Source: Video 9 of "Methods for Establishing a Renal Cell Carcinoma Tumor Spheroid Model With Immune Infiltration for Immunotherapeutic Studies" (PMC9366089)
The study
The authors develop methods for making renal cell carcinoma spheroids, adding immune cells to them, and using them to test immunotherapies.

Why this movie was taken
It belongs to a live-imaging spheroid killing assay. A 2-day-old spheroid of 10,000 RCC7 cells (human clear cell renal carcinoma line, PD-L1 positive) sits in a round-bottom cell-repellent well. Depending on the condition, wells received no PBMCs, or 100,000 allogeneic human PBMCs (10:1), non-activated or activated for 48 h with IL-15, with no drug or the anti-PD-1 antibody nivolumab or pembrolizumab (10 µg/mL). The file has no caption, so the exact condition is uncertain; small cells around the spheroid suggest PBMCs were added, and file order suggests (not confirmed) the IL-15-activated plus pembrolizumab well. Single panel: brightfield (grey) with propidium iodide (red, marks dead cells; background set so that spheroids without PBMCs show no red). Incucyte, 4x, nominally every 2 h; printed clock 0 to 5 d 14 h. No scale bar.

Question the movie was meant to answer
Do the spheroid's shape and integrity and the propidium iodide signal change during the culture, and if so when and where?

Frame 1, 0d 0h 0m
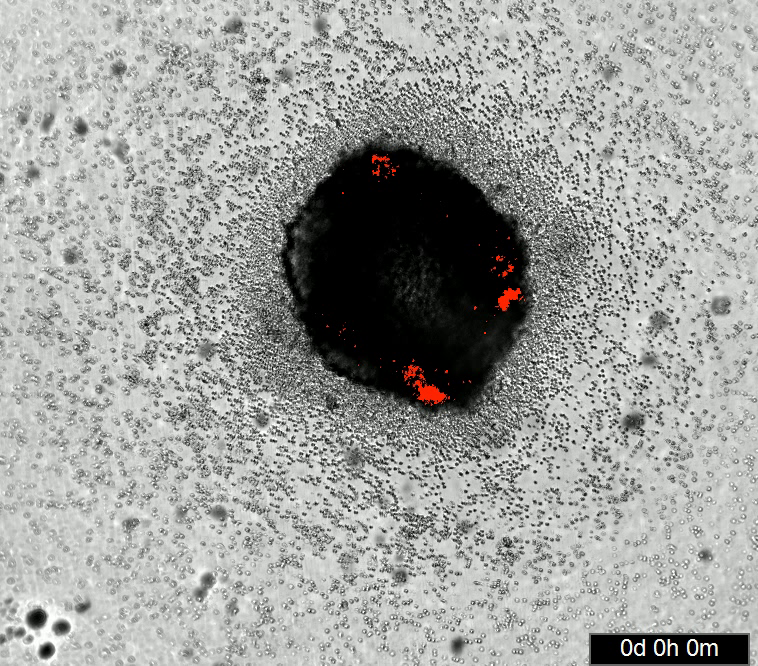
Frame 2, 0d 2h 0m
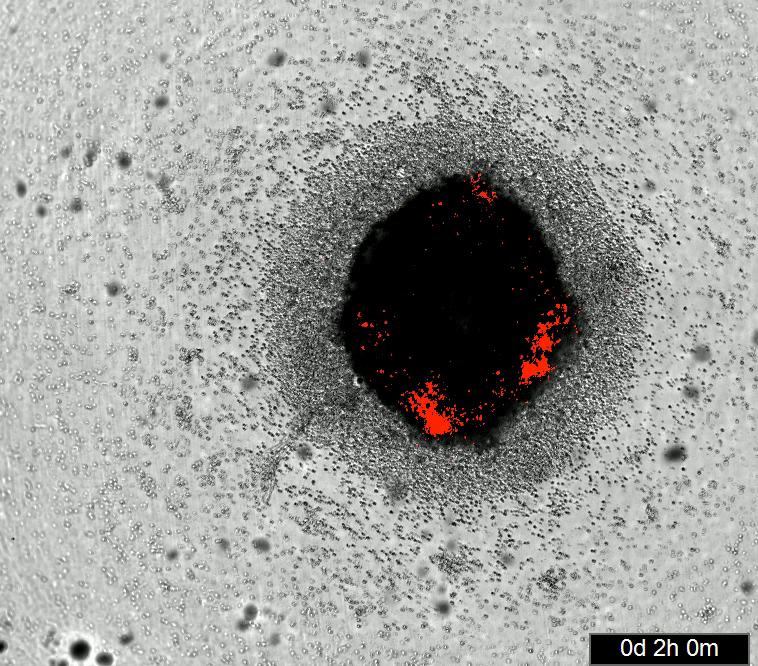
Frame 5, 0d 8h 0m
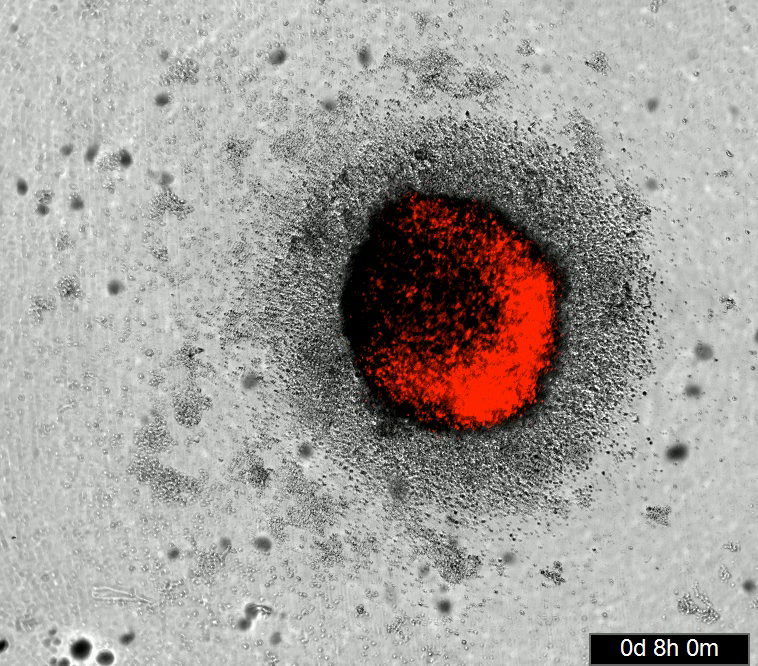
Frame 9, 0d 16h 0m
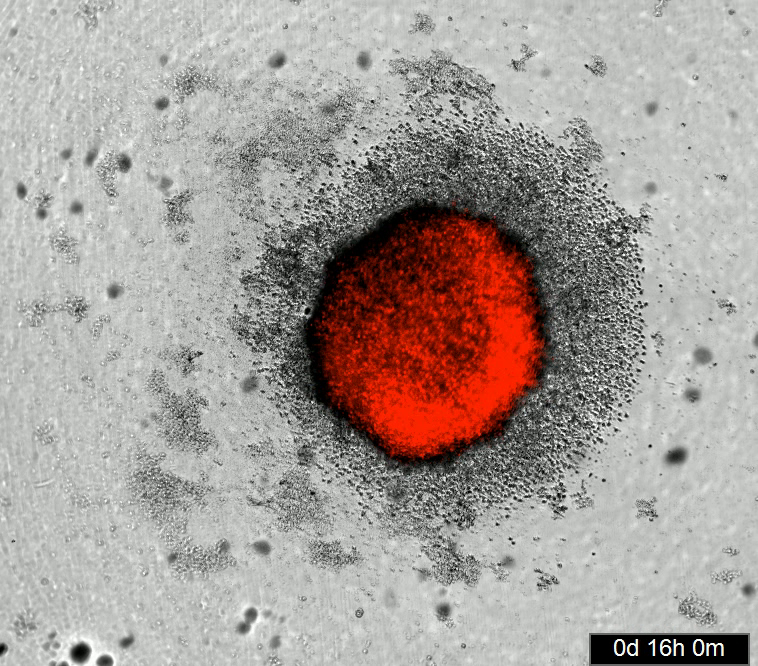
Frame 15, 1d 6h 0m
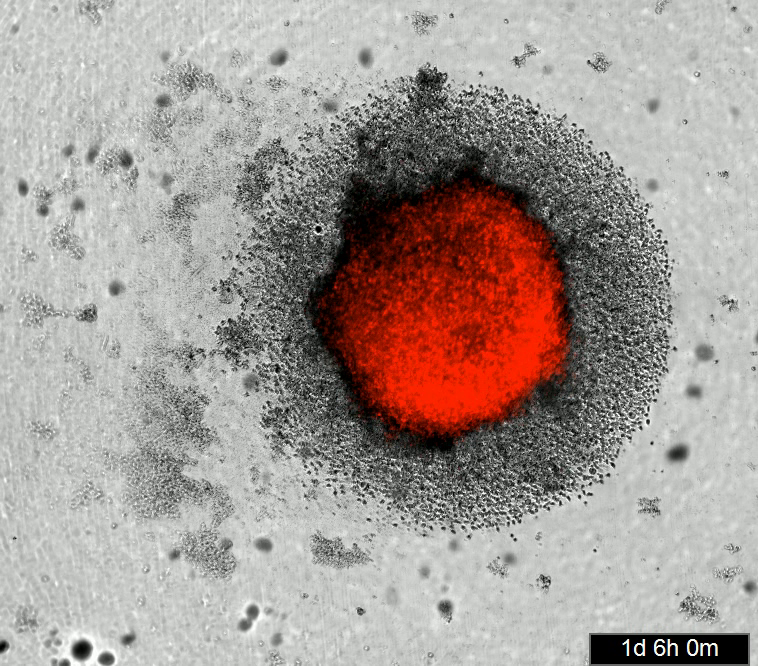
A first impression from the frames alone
Membrane rupture crosses the tumour as a one-sided front within about 16 h. Seen: propidium iodide starts in a few rim patches. By 6 h it forms a continuous crescent along one flank. It then grades inward as speckles, fills the middle at 8-10 h and reaches the opposite flank last, at 12-16 h. Seen: at 2 h the PBMC collar surrounds the tumour on all sides, so equal access should have given a closed ring of death rather than a crescent. Inference: local recruitment, help from dying neighbours (released danger signals, toxic contents) or a weakened flank could propagate death. Uneven PBMC composition, or a surface hidden from the objective, could also give this pattern. The notes report slower death in two companion wells with PBMCs, so this pace is unusual in the series.

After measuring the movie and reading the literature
Immune attack kills one side of tumour first
In two filmed kidney-cancer spheroids attacked quickly by immune cells, dead-cell stain begins in a few edge patches, covers one side first and reaches the other side hours later, and the stained side turns with the spheroid; what makes that side die first was not tested.

The cause of the one-sidedness could not be tested: effector cells are unlabelled, images come every 2 h in one projection, and there is no wound or perforin block. The test I could run for spread from the first patches came out against it in one of two wells. In the main movie a plain one-flank gradient explains more arrival-time variance (0.49) than distance to those patches (0.31); in movie 6 they are near even (0.43 and 0.47).

What is seen is solid. A tumour ringed by immune cells should die as a closed ring. Here stain starts in three rim patches, at the bottom, right and top, becomes a lower-right crescent by 6 h, reaches half its final level in the core at about 9 h and on the opposite flank at 10-12 h. The stained fraction rises from 0.03 to 0.70 by 16 h, then stops. The far flank stays dim and 9-18% of the area never crossed threshold by 16 h, so the crossing is incomplete.

The pattern belongs to the spheroid. It rolls by up to 37 degrees between frames, and the red turns with the outline in 2 of 2 wells tested (16 steps, r = 0.98). New stain lies nearer old stain than equally deep tissue does, in 10 of 10 frame tests, though the margin is small by 10 h and neighbouring bins are not independent.

One-sided onset occurs in 4 of 4 PBMC movies opened, fast in 2 and over days in 2, with movie 8 the weakest. The 2 movies without PBMCs show almost no red, but their background was set to zero, so they are a weak control. Figure 6A prints another case, on the upper flank. The pace is ordinary: the paper reports a plateau at 16-20 h. It does not comment on position.

Why one side? The PBMC collar is not denser there; in movie 6 it is lighter. A thinner or weaker flank is the leading simple cause: most wells begin right or lower right, where early brightfield is lighter even without PBMCs. The top patch, which hardly expanded, also speaks against simple spreading. Dead clumps stuck to the rim, hidden surfaces and display thresholding remain possible.

The nearest paper opened, PMC12520373, already shows edge-first death by PI; cooperation and swarming of T cells are also known. Seven searches found no one-sided front, but only openings and selected passages were read. I rate the observation confirmed, propagation unproven, and the case a modest variant of known immune attack.

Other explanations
1. Weaker, thinner or looser flank with no propagation (about 0.45). For: flank gradient beats seed distance in 1 of 2 wells; brightfield is lighter to the lower right in early frames of movies 4, 7, 5, 8, and most red centroids in movies 9, 6, 5, 8 lie right to lower right, suggesting a shared lopsided shape. Against: the Fig. 6A well starts on top; a smooth gradient alone does not predict the isolated top patches.
2. Fixed illumination or gain as sole cause: excluded in 2 of 2 wells by co-rotation. Thickness or scattering within the spheroid would co-rotate and is not excluded. Display thresholding: gain plus offset R2 0.944 against 0.950 for delays (main), 0.917 against 0.927 (movie 6); AIC favours delays.
3. Denser PBMC collar on the early flank: not supported in 2 of 2 wells (rho 0.01 main; movie 6 rho -0.75, lighter collar where death is earlier). Brightfield is a crude density proxy; NK/T composition unknown.
4. The 0 h patches are dead PBMC clumps stuck to the spheroid (about 0.25); not tested.
5. Death on the hidden upper surface, or PI masked by thick or PBMC-covered regions; not tested, and likely contributes to the dim upper-left.
6. Spontaneous core necrosis alone: unlikely, since red starts at the rim.

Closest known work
Nearest: PMC12520373 (opened): NK cells on tumour spheroids with live PI; one line dies from the edges, another from the middle, shown by PI line profiles. Same readout and edge-first death; left as new here is only the one-sidedness, its co-rotation with the spheroid, and core-before-far-rim order in the main movie.
PMC9166723 (opened): first T cells on B16 spheroids recruit more and cooperate in killing. Candidate mechanism; no mapped front in passages read.
PMC7669268 (opened): cytotoxic T cells swarm to tumouroids by CCL3/CCL4. Candidate mechanism; recruitment, not a death front, in passages read.
PMC6417026 (opened): allogeneic T/NK plus IL-15, Incucyte caspase-3/7, near-complete HT29 spheroid destruction at 48 h; no geometry in passages read.
PMC4422268 (opened): NK cells sit in peripheral proliferation cones; no death map in passages read.
PMC9366089 (source, opened).

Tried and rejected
Fixed optical asymmetry as sole cause (rejected). Denser collar on the early flank (no support). Depth as predictor (ring means explain 22-31% of variance; linear correlation -0.19 to 0.03). Unusual pace (rejected). Seed distance as the sole organiser (not upheld: main 0.31 against flank gradient 0.49). My first contiguity null ignored depth (its frame 5 effect at the lower threshold was weak, 49% against 38% available); redone depth-matched. First segmentation failed on movie 5, replaced. Rank-1 and gain models could not exclude thresholding. No speed in micrometres: the movie has no scale bar.

